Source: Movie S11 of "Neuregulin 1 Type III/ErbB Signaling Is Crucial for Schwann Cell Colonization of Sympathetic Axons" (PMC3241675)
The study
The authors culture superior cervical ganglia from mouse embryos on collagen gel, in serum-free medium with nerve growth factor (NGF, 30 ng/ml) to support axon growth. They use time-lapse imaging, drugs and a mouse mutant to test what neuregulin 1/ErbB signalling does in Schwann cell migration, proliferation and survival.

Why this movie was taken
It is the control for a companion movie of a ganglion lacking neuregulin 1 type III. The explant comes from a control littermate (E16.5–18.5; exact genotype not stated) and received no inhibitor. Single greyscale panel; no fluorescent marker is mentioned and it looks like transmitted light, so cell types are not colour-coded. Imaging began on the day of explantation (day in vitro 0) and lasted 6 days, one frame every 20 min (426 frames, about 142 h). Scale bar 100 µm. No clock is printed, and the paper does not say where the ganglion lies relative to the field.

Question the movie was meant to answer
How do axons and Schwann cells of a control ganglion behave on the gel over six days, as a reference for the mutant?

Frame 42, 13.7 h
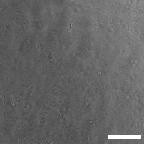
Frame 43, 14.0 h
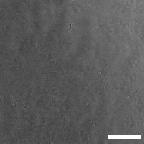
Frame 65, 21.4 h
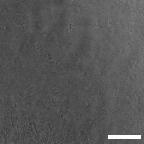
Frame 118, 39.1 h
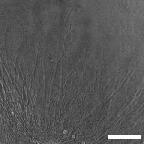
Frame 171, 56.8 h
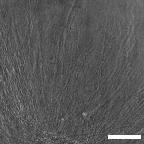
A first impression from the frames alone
Glial entry lags axons by about a day although the first clear migrant moves faster than the axon front. Frames: fibres enter at about 20-21 h and the main front advances about 200 µm in 17.7 h (about 12 µm/h). The first clearly tracked fibre-aligned body starts only at about 50 h and then covers about 180 µm in 6.5 h (about 28 µm/h). Inference: once moving, the cell is fast enough to catch the front, so speed alone does not explain the delay. Departure may need a permissive step, such as enough axons, accumulated contact signalling, glial release from the ganglion, or a change in glial state. Established: axonal type III neuregulin acts on Schwann cells by contact. Caveat: earlier flat glia could hide in the dense proximal texture, and cell identity is unlabelled.

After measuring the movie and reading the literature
Cells trail fibres; their departure time stays hidden
In one cultured ganglion, fibres come out first and conspicuous cell bodies reach the same distance roughly 18 hours later, but the cell said to set off at 50 hours was already among the fibres by about 46 hours, and the movie cannot show when cells actually left the ganglion.

What could not be tested comes first. Cells in this movie are unlabelled and departure from the ganglion is not seen, so neither departure time nor its cause can be measured. Everything below concerns one control explant unless stated.

The first reader's two speeds hold. The left-flank fibre front advances at about 12-14 µm/h from 22 to 50 h. A fibre-aligned body runs 170 µm in 6.7 h from 50 h, 25.6 µm/h, above all 37 displaced comparison paths.

The stated start does not hold. Both fibre-aligned bodies that I followed (2 of 2) were in the fan before 50 h: the claimed migrant sat about 160 µm out from 45.7 h and crept for 4 h, and another ran at 33 µm/h from 43.7 h. At 50.0 h there is a one-frame flash; division is possible, but a streak already lay at the inner site.

A lag remains, against my first reading. Fibres passed 130-160 µm at about 25-26 h, yet no outward body clears background in the distal zone until about 42 h, although bodies there are detectable. Conspicuous bodies thus arrive roughly 18 h after fibres. This is arrival, not departure. Near the edge I recovered only 7 of 27 implanted bodies, and the scan found no outward excess even at 42-50 h, when bodies were already in the fan. At observed speeds of 10-33 µm/h the transit takes about 4-16 h, so cells may have left roughly 7-21 h after fibre entry. That is inference.

Speed does not settle the cause. Both bodies showed a fast run, but one crept first, and motion in its strip later reversed. In S1, labelled cells have a median 2-h speed near 8 µm/h by rough tracking. A wait at the ganglion and slow stop-and-go travel both remain possible.

Other movies do not decide. S2 begins with fibres 155 µm out and shows few strong movers until DIV1+8 h, which fits some lag. S1 starts with cells already spread. One mutant body follows the first detected fibres by about 4 h.

All five figures were opened; the text says axons are 'followed by a wave of migrating cells', without timing. PMC6914761 describes the same order in injured nerve, with Schwann cells later passing the axon front. What is left as new is a single-explant arrival lag. Labelled ganglia with the edge in view would separate waiting from travel.

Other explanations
(1) A permissive step delays departure (first reader): for, an arrival lag of about 18 h with run speeds above the front, and few early movers in S2; against, nothing measured at the ganglion edge, 1 mutant body about 4 h behind fibres; a wait and slow stop-and-go transit are not separated; 0.35. (2) Average transit speed is low, so lag accumulates during travel: for, 10.6 µm/h creeping, reversal, S1 median 2-h speed about 8 µm/h; against, both runs are fast; 0.45. (3) Early glia were present but hidden in proximal texture: for, 7 of 27 implants detected and no proximal excess even at 42-50 h; against, none emerges distally before 42 h; 0.4, compatible with (2). (4) Body is a bundle shift or varicosity: 0.15. (5) Macrophage or fibroblast rather than glia: not excluded without marker; 0.15. (6) Noise or splice: <0.05.

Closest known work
Nearest: PMC6914761 (opened, passages): injured sciatic nerve, PLP-GFP; axons ahead of proximal Schwann cells on day 4 with none at the axon front, a few Schwann cells ahead of it from day 5. Same order and catching-up; adult injury, fixed time points. PMC3241675 (source, opened): same assay and order, no lag measured. PMC3445819 (opened, passages): same ganglion assay; numerous axon-associated Schwann cells out by DIV3; no departure time in passages read. PMC7175199 (opened, passages): DRG explants, neurite growth and Nestin-GFP migration quantified; no lag found in passages read. PMC3544780: not in open collection, unread. Left as new: only an arrival lag of about 18 h from one unlabelled explant.

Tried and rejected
My earlier conclusion that the delay is 'mostly a detection limit' was too strong and is withdrawn: the distal zone was sensitive and still empty before about 42 h. A check's directional scan had the sideways tilt reversed for outward paths and let rounded bodies in; its S11 OUT/IN values are discarded and a check replaces them. Unconstrained tracker jumped to other bodies, discarded. Right-sector fronts failed on high baseline; same threshold fails for the left side of S12. First S2 radial script crashed. The 45.7 h body could not be traced back to the edge. Division at frame 151 not proven. Two S1 first-frame detections are scale-bar edge, dropped.

